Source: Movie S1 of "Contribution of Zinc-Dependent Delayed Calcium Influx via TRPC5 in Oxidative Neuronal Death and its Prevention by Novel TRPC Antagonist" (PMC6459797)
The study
The authors expose cultured mouse cortical neurons to oxidative stress, mainly hydrogen peroxide (H2O2), and study intracellular zinc and calcium, the ion channels involved, and a candidate protective drug.

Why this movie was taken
It is part of the basic description of ion changes during H2O2 treatment, without the drug. Pure neuronal cultures from the cortex of embryonic day 14 mice (ICR strain, as far as the text says) were treated with 25 µM H2O2. Left panel, green: FluoZin-3 AM, a loaded dye that reports free zinc. Right panel, red: R-GECO1, a genetically encoded calcium indicator introduced by transfection. Both are brighter when their ion rises. Live fluorescence microscopy; the printed clock (h:min) runs from 00:00 to 04:04 over 489 frames, so about 30 s per frame, although the methods say one image per minute. It is not stated whether 00:00 is the moment H2O2 was added, or whether both panels show the same field. No scale bar.

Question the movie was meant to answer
Do the zinc and calcium signals in neurons change during H2O2 treatment, and if so, when and for how long?

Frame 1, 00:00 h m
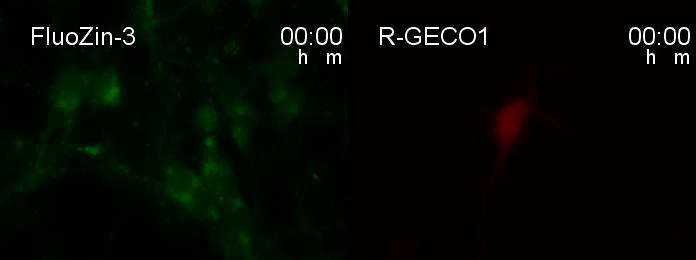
These cortical neurons hold two ions very low in the cytosol. In neurons generally, most zinc is bound to protein thiols such as metallothionein or stored in vesicles, leaving very little free, while pumps and exchangers hold calcium near 100 nM against a roughly ten-thousand-fold gradient. H2O2 can upset both: oxidised cysteines release zinc, and oxidant-sensitive channels, together with failing pumps, can let calcium rise. The movie asks whether and when each ion climbs, and whether the rises last.

At the clock's start, the neurons look close to rest. FluoZin-3, loaded into many cells, glows weakly in cell bodies and along neurite bundles, with a few brighter spots in or beside the somata. These are probably zinc-rich vesicles or dye trapped in compartments, since AM dyes often enter organelles. R-GECO1 marks mainly one neuron, as expected of sparse transfection; its compact soma and tapering process look intact, and its dim signal fits low calcium.

Brightness also depends on dye loading and expression, so only change over time will be informative. H2O2 may already be present, so this is not necessarily an untreated baseline, and the calcium-reporting neuron cannot be assumed to lie among these zinc-reporting cells.

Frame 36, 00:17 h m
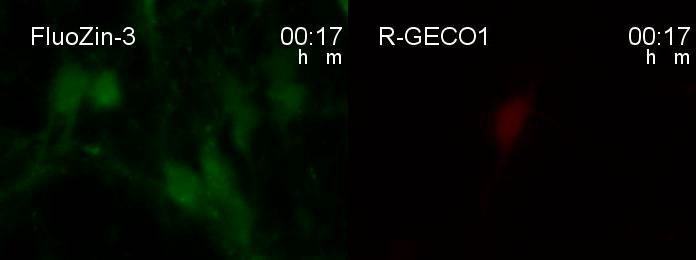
Free zinc is starting to rise through the cytosol of these neurons, while calcium is not. Over the first three minutes FluoZin-3 barely changes. From about five to six minutes its signal spreads evenly through the somata, in several neighbouring cells at once, as expected if oxidant reaches them all. Most of the gain, roughly 35 to 80% depending on the cell, is made by 13 minutes; the climb then slows almost to a pause by 17 minutes. A cell-wide rise over minutes fits H2O2 oxidising the thiols of zinc-binding proteins, probably metallothionein, which releases zinc under oxidative conditions in other work (PMC2988061), though entry from outside is not excluded. The slowing suggests that this first release is nearly spent or that rebinding has caught up.

Many of the bright spots in and beside the somata fade as the diffuse signal grows. Zinc-holding compartments may be emptying into the cytosol, which would support the earlier guess of vesicular zinc, but dye leaking out of organelles or a slight focus shift could look similar.

The R-GECO1 neuron keeps its shape and dims by about a quarter, probably by bleaching, so it shows no calcium rise. In the cells sampled, zinc therefore moves first, and an early calcium surge is not an obvious trigger.

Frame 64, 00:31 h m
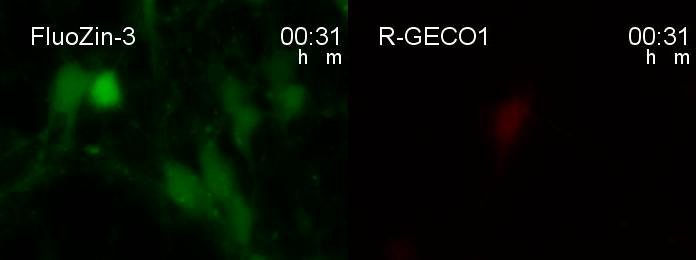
Zinc enters a second, steeper climb from about 20 minutes, and its handling now diverges between cells. One compact soma more than doubles its FluoZin-3 signal between 17 and 31 minutes and ends far brighter than the rest. The neuron touching it gains about 60%, more than glow from its neighbour can explain, the central and far-side somata gain half or more, and the larger grouped somata about 20%. Dye loading could exaggerate the size of a rise but would not by itself produce it, and the brightest soma does not shrink enough for concentrated dye to explain it. All these cells presumably meet similar H2O2, so the brightest one probably has weaker peroxide removal, more oxidisable zinc-binding protein, or less spare capacity to rebind or export zinc. The signal fills its soma evenly, which fits release into the cytosol, though zinc entry is still possible. The unequal rises suggest that buffering is slipping everywhere, but at different speeds.

R-GECO1 still shows no calcium rise. The neuron's soma dims a little further and its thin process fades from view, more likely through bleaching or focus drift than neurite loss, since the soma keeps its shape. Zinc can thus keep rising for half an hour without detectable calcium overload in the reporting neuron, though the two ions may not be sampled in the same cell.

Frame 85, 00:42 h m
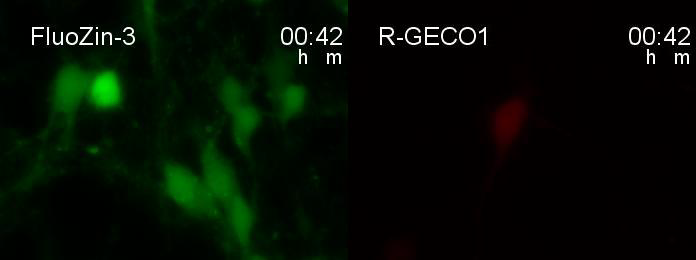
Zinc now climbs faster in cells that lagged before. The grouped somata below the brightest cell, the central ones, and the more compact soma on the far side gain about 35 to 60% in FluoZin-3 from 31 to 42 minutes, while the neuron touching the brightest cell gains only about a fifth. Buffering in the lagging cells is therefore losing ground. Cultured neurons generally break down added peroxide, so a rise lasting this long probably reflects continuing zinc release or entry, or weakened rebinding and export.

The brightest soma gains most before about 37 minutes and then slows. Its zinc may be nearing a new balance, but FluoZin-3, which binds zinc at nanomolar levels, could also be approaching saturation.

The R-GECO1 neuron's thin process is visible again, so it was not lost. Its soma begins to brighten from about 40 minutes, by roughly a tenth, without becoming sharper. Focus drift could contribute, but a small calcium rise is possible. Calcium overload is not evident.

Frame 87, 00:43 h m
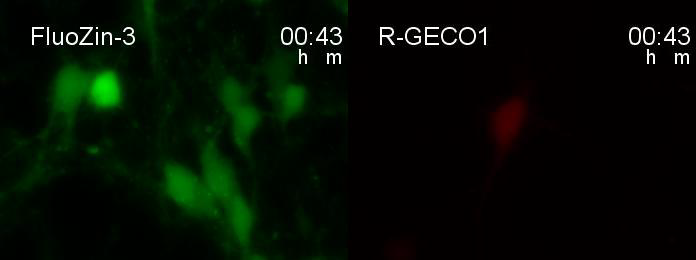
Zinc barely changes over this minute. FluoZin-3 holds the same ranking between cells, with the compact soma far above the neuron touching it and the grouped somata in between, and the differences are no larger than frame-to-frame flicker. The zinc rise is therefore a drift over many minutes, with no sudden release or wave passing between neighbours. That suits a small, lasting imbalance between zinc supply and its rebinding or export better than abrupt membrane failure, which would probably let dye escape and dim a soma quickly.

The R-GECO1 neuron is still dim, with its soma and process intact, but its soma continues to edge upward by a few percent. This may be a slight calcium rise and is far from overload. At about one image every 30 seconds, brief calcium transients from firing, which typically last about a second, could be missed.

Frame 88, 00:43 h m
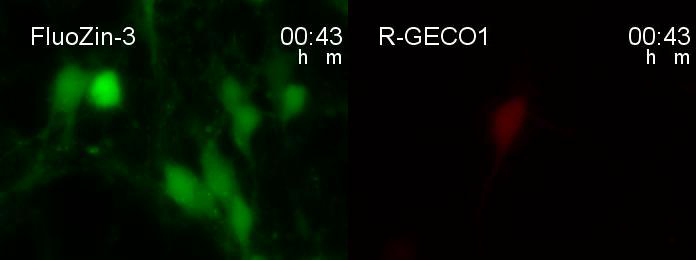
Zinc appears to step up in almost every neuron between these two consecutive images, but probably because imaging paused between them. The grouped, central and touching somata gain about 11 to 16% in FluoZin-3 at once, the brightest soma 5% and the slow upper soma on the far side almost nothing. Cells that were climbing fastest step most, and each step equals roughly the previous pace continued for several more minutes. Brighter illumination should have lifted the slow soma in proportion too, and a synchronised burst of zinc release should not follow each cell's earlier rate so closely. A short unrecorded gap therefore fits best, although the clock shows none and a change of settings cannot be excluded. The somata keep their outlines and hold the dye, so their membranes still appear intact at this raised zinc level.

The R-GECO1 neuron's soma also brightens by about a tenth, and its process is clearer. This continues its recent upward drift and may be a small calcium rise, although it remains far from overload. Zinc is thus clearly elevated while calcium is at most beginning to move.

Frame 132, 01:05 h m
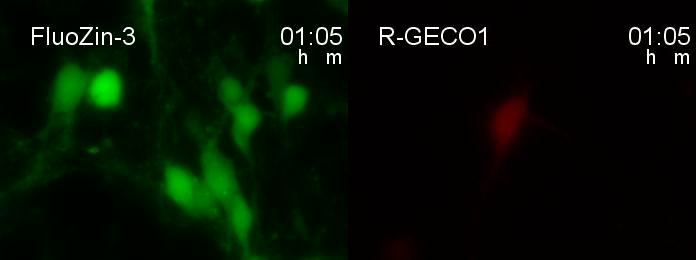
Calcium in the reporting neuron becomes unstable, rising and falling three times. R-GECO1 climbs to a peak at about 00:49, close to double its resting level, rises again at about 00:55, returns fully to rest by 01:01, then brightens by about half within a single image at 01:05. The soma changes neither outline nor sharpness enough to explain this, and the rises are steep while the falls take minutes, so focus drift is unlikely. R-GECO1 can be photoactivated by blue light, but that effect decays within seconds (PMC3586699). Calcium probably enters or leaves stores in bouts, and pumps and exchangers can still clear it. The soma remains unswollen.

Zinc keeps accumulating, slowly and unevenly. The central and compact far-side somata gain about a third in FluoZin-3 between 00:43 and 01:05, the lower group 16 to 26%, and the neuron touching the brightest cell only 8%. Physical contact evidently does not equalise zinc, so each cell's own supply, buffering and export probably set its level. The brightest soma peaks near 00:52 and then slips slightly, through a new balance, dye saturation or bleaching. No cell clearly recovers, so rebinding and export are not yet reversing the load.

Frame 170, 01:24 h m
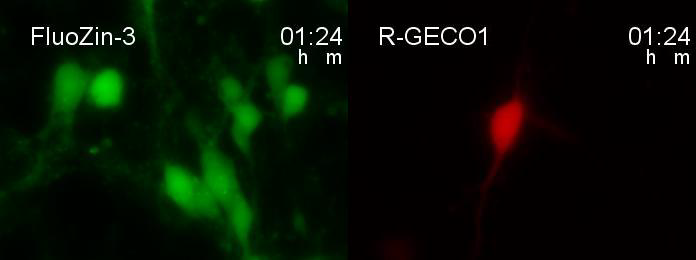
Calcium control now gives way in the reporting neuron, after the smaller, reversible rises of the previous half hour. After the 01:05 rise R-GECO1 falls back by 01:10, creeps up to 01:18, strengthens from about 01:20, and then climbs steeply, so that by 01:24 the soma is about two and a half times brighter than four minutes earlier and its processes brighten too. A faint out-of-focus R-GECO1 object nearby does not jump, which argues against illumination. Sharper focus may add a little but cannot account for a rise this large.

The steep onset suggests a threshold: calcium entry through oxidant-sensitive, voltage-gated or glutamate-gated channels, or release from stores, probably now outruns pumps and exchangers weakened by oxidation or low ATP, which had cleared the earlier bouts. The neuron's outline is intact, so gross membrane rupture is unlikely. Whether the rise will last is not yet clear.

FluoZin-3 has largely levelled off in the lower group and the compact far-side soma. The brightest soma declines by about a tenth while still sharp, perhaps through bleaching or partial zinc clearance. One lagging soma on the far side instead climbs by about 60%. No zinc surge accompanies the calcium jump. Zinc precedes calcium, but the order does not show that it causes the calcium rise, especially if different cells are sampled.

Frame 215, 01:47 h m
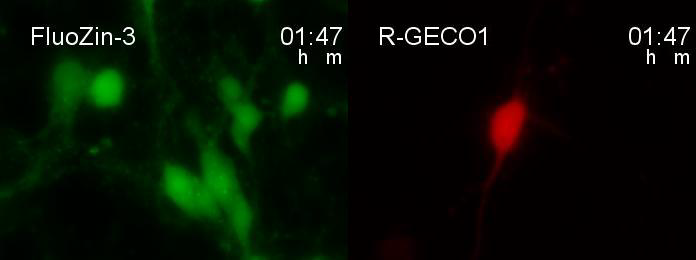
One zinc-loaded neuron on the far side now abruptly loses its FluoZin-3 signal, probably because its membrane has failed. Its soma, the last to load with zinc, keeps brightening until about 01:38, turns broad and faint by 01:43 and is gone by 01:47. The neuron touching it stays bright and sharp, so focus or illumination does not explain the loss. Zinc recovery would more likely dim the cell within its outline; rupture lets zinc and dye escape together, though detachment is also possible. This cell was not the brightest, so peak FluoZin-3 signal alone does not predict which cell fails first.

The neuron touching the brightest cell begins to fade at almost the same time, from about 01:36, and has lost over a quarter of its signal by 01:47 while the brightest soma beside it keeps its outline. It is probably losing dye through a leakier membrane, more slowly than the cell that vanished. Most other cells keep their zinc signal high, with modest declines.

The calcium rise lasts but is partly checked. R-GECO1 peaks near 01:27, falls by about a sixth by 01:34 and then holds high, so removal trims the first surge without restoring rest. The soma's outline widens a little, which may be early swelling. Faint dots appear near the neuron's upper process and might be neurite beading, but the soma remains intact. Sustained calcium has therefore not yet ruptured this neuron.

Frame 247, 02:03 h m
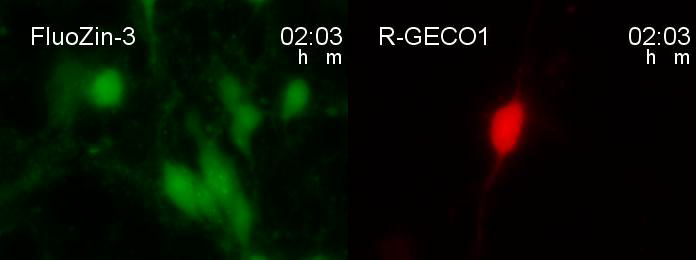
Calcium overload deepens in the reporting neuron. Its soma holds a high R-GECO1 signal until about 01:53, then brightens by a further fifth to 02:03, so calcium entry or store release again exceeds removal and the indicator was not yet saturated. The soma's outline stays the same size, so concentration of the indicator by shrinkage does not explain the rise. Its main lower process keeps its signal, and only the fine side process weakens while the dots near the upper process blur. Focus drift explains this better than degeneration, so the beading I suggested gains no support.

The neuron touching the brightest cell loses almost half of its remaining FluoZin-3 signal, in a smooth, decelerating decline and without the abrupt collapse seen earlier on the far side. The brightest soma beside it keeps a clear outline, so defocus is not the main cause. Dye is probably escaping slowly through a damaged membrane, though unusually strong zinc clearance in this one cell cannot be excluded.

FluoZin-3 drifts down by roughly a tenth to a sixth in most other somata and neurite bundles. A decline shared this widely fits bleaching or dye leak better than a coordinated recovery of zinc control, although some zinc export cannot be excluded. No other cell shows sudden rupture.

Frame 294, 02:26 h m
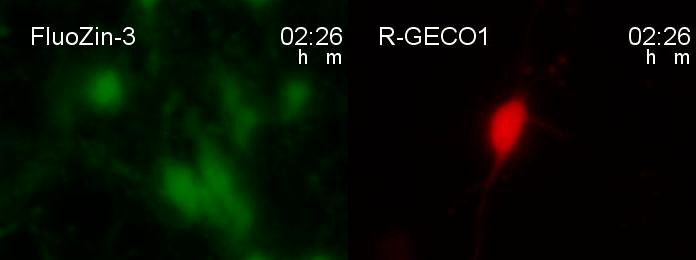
Calcium overload persists in the reporting neuron without destroying it. R-GECO1 stays high in the soma throughout these 23 minutes, about an hour after the jump, and the lower process remains continuous. Pumps and exchangers are therefore still not restoring rest, yet the membrane must be intact enough to retain the indicator protein. A steady signal could mean that entry and removal now balance at high calcium, or that the indicator is near saturation. The soma's outline grows by nearly a tenth, perhaps slow swelling as ions and water enter, although a slight softening of its edge may add to this.

The dots near the upper process reappear and a fine side process sharpens as the upper process fades. Focus drift thus explains their earlier fading better than degeneration does; the dots could still be a beaded branch, but nothing shows beads forming.

The zinc-loaded neurons all lose FluoZin-3 signal gradually while their edges and bright spots blur. Defocus spreads the light, but signal summed over wider areas around the somata also falls, by about a tenth in the lower group and a quarter or more elsewhere, so bleaching, dye leak or some fall in free zinc must contribute. The neuron touching the formerly brightest cell is now hardly distinguishable, completing its slow loss. No soma abruptly empties, so no further sudden rupture is evident.

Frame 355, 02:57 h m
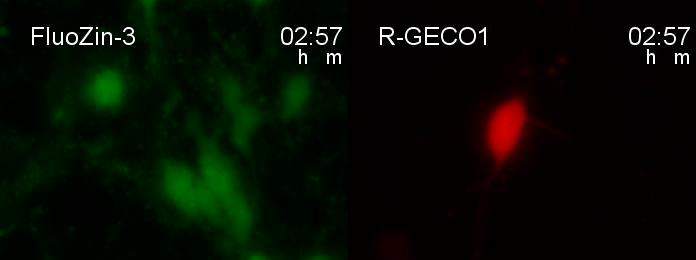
The neurons stay in a prolonged, unresolved state of ion overload, and the calcium-loaded neuron is now swelling slowly. Its calcium has been high for about an hour and a half. R-GECO1 in its soma dims by about a tenth between 02:26 and 02:57, but the soma's outline grows by a similar amount and the cell's total signal falls only about 2%. The same indicator is therefore mostly spread over a larger soma, and calcium itself need not have fallen; extrusion has not restored rest. The edge is no softer than before, so defocus does not explain the growth. Swelling fits sodium, chloride and water entering a cell whose pumps are failing. Its lower process weakens meanwhile, which could be early neurite failure or a small focus shift.

FluoZin-3 slows its earlier decline and holds roughly steady in the brightest soma and lower group, though the central and far-side somata still lose about a tenth. Fine neurite spots and the brightest soma become crisper without regaining much signal, so most of the earlier fading was not focus alone; bleaching, dye leak or some zinc clearance must share in it. The remaining somata still retain dye and none empties abruptly, so their membranes probably remain closed. Raised zinc or calcium can evidently persist for a long time before any rupture.

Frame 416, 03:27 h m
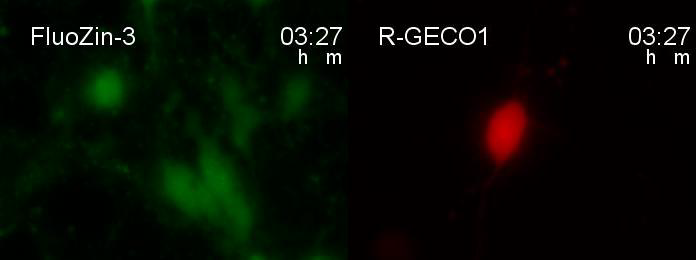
The reporting neuron remains calcium-overloaded two hours after the jump, and its soma keeps swelling and begins to round up. The soma grows wider without growing longer, and its upper shoulder becomes rounder by 03:27. R-GECO1 per unit area falls slightly, but the neuron's total signal drops only about 2%, so dilution in a larger soma accounts for most of the dimming and leaves little room for bleaching, leak or a fall in calcium. The soma keeps its indicator, so its membrane has still not ruptured. The fine side process nearly disappears, which would fit neurites failing as the cell rounds. However, the lower process fades around 03:12 and is visible again by 03:22, so focus drift is also at work and the weakening of this process noted earlier was probably not neurite failure.

FluoZin-3 declines a little in most somata, more in the far-side and central ones, without any cell emptying abruptly. A loss this slow and shared again suits bleaching, dye leak or defocus better than zinc clearance. The differences between cells persist, so the surviving neurons probably still carry their zinc load with membranes closed.

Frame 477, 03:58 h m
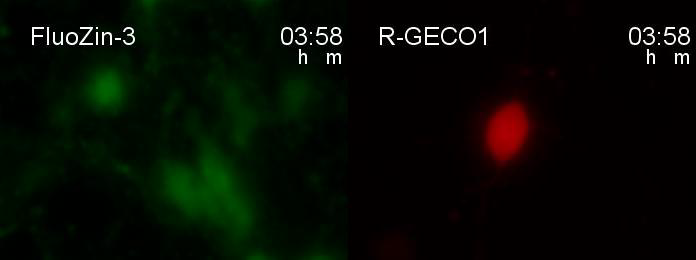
Calcium overload in the reporting neuron now outlasts two and a half hours, still without recovery or rupture, and the soma is clearly rounding and swelling. It becomes about a tenth wider over this half hour at nearly constant length, and its edge stays at least as sharp, so defocus does not explain the change. R-GECO1 per unit area falls by a little over a tenth while the neuron's total signal falls only about 3%. Dilution in the swollen soma therefore explains most of the dimming, and calcium probably remains high. The lower process drops to a bare trace at about 03:40, in the same image in which the nearby dots dim, so that drop is a focus shift; neurite failure would fit the rounding but is not proven.

FluoZin-3 also falls gradually as soma edges blur. The surviving far-side soma fades most, almost into the background, slowly and without the abrupt collapse of its former neighbour. Slow dye leak or defocus is likelier than zinc clearance, though export in this one cell cannot be excluded. The brightest soma and the lower group still hold signal, so most of these cells probably keep closed membranes while their ion balance remains unrestored.

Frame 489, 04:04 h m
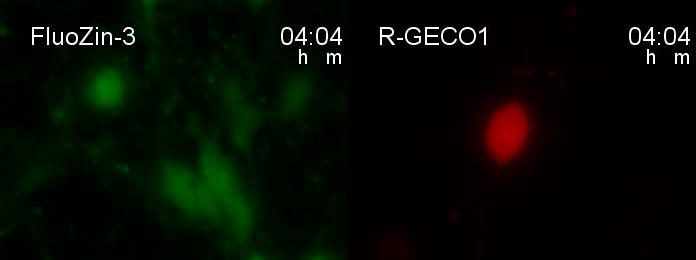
The movie ends with both ions still unresolved: over these six minutes calcium in the reporting neuron does not recover, and the zinc-reporting cells neither empty nor clear. R-GECO1 in the soma stays essentially steady, about 2 h 40 min after the jump. The soma ends some 60% larger in outline than at the jump and nearly oval, yet it holds almost all its indicator, so this is swelling with a closed membrane. Its lower process remains barely traceable, leaving neurite failure unproven.

FluoZin-3 holds steady until the last image, when the brightest soma, the lower group and fine neurite spots sharpen together. The far-side soma also regains a clearer outline, so its near-disappearance was at least partly defocus, which weakens the case for zinc export or dye leak there.

Across the sampled cells, zinc rose within minutes, calcium first rose reversibly from about 43 minutes and then stayed high after about 80, one zinc-loaded cell was lost abruptly near 01:43 and another faded over the following hour. The sequence fits early zinc release followed by calcium control that falters and then fails, but cannot show that one causes the other, or that the surviving cells will die.

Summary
Neurons keep free zinc low by binding and storing it, and calcium low by pumping it out; oxidants can weaken both controls. Here, under H2O2, zinc moved first. FluoZin-3 rose from about five to six minutes, spreading evenly through somata, as expected if oxidised proteins or vesicles release zinc, though entry is possible. The rise nearly paused at 13-20 minutes, then resumed. Cells differed: one soma climbed steeply from 20 to 37 minutes and peaked near 00:52, most others peaked at about 01:05-01:30, and one lagged until about 01:38. The signal then declined everywhere, the brightest soma first and before any blurring, so bleaching, dye leak or some zinc clearance must add to later defocus.

Calcium in the single reporting neuron was low until about 00:40. It then rose and fell in bouts peaking near 00:49, 00:55 and 01:05, climbed from about 01:20, jumped by 01:24, dipped partly, rose again from about 01:53 to 02:05 and remained high to 04:04. Its soma outline grew by about 60% and rounded up, yet total R-GECO1 fell only about 7% from its maximum: swelling without gross rupture. One zinc-loaded cell abruptly lost its signal between 01:39 and 01:47, and the neuron touching the brightest cell faded from about 01:36 over the next hour, both probably through membrane failure, the first possibly through detachment. No clear recovery of either ion was seen.

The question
Partly answered. Both signals change. Zinc rises early (00:00 against 00:43) and remains high at 01:24; calcium is only starting to move at 00:43, is high at 01:24 and persists at 02:57 and 04:04. The order, zinc before calcium, is clear for the cells shown, with a lead of about 35-40 minutes over the first reversible calcium rises and about 75 minutes over the lasting one. How long zinc stays raised is less clear, because the later FluoZin-3 decline mixes bleaching, leak and blurring; some cells remain above their starting signal at the end. A simultaneous step in FluoZin-3 at 00:43 looks like a short unrecorded gap, so clock times may be off by several minutes. Calcium timing rests on one neuron, possibly in a different field. Without an untreated control or a stated time of H2O2 addition, the movie cannot prove H2O2 caused the changes, or that zinc drives calcium.

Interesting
First, touching neurons accumulate and lose zinc signal differently. The brightest soma is about twice its neighbour at 00:43, yet that neighbour fades almost completely by 02:57 while the brightest cell remains in view, and the abruptly lost far-side cell was the last to load. Peak zinc may predict death poorly. Moderately sure for these cells, and the early part of the slow loss is not defocus. Test by tracking many cells with propidium iodide, a zinc-insensitive dye and focus correction.

Second, calcium rises reversibly several times before it stays high. Pumps and exchangers could clear calcium for half an hour and then could not, which suggests declining energy or growing permeability. The bouts are fairly sure in one neuron, their cause speculative. Test with dual zinc and calcium imaging in the same cells, adding the zinc chelator TPEN, channel blockers or calcium-free medium, and an ATP sensor.

Third, the calcium-loaded soma swells for over two hours while its total indicator signal hardly falls, so dimming per area is mostly dilution. Swelling is sure, its mechanism not. Test with a calcium-insensitive volume marker, sodium or chloride substitution, and propidium iodide to time rupture.

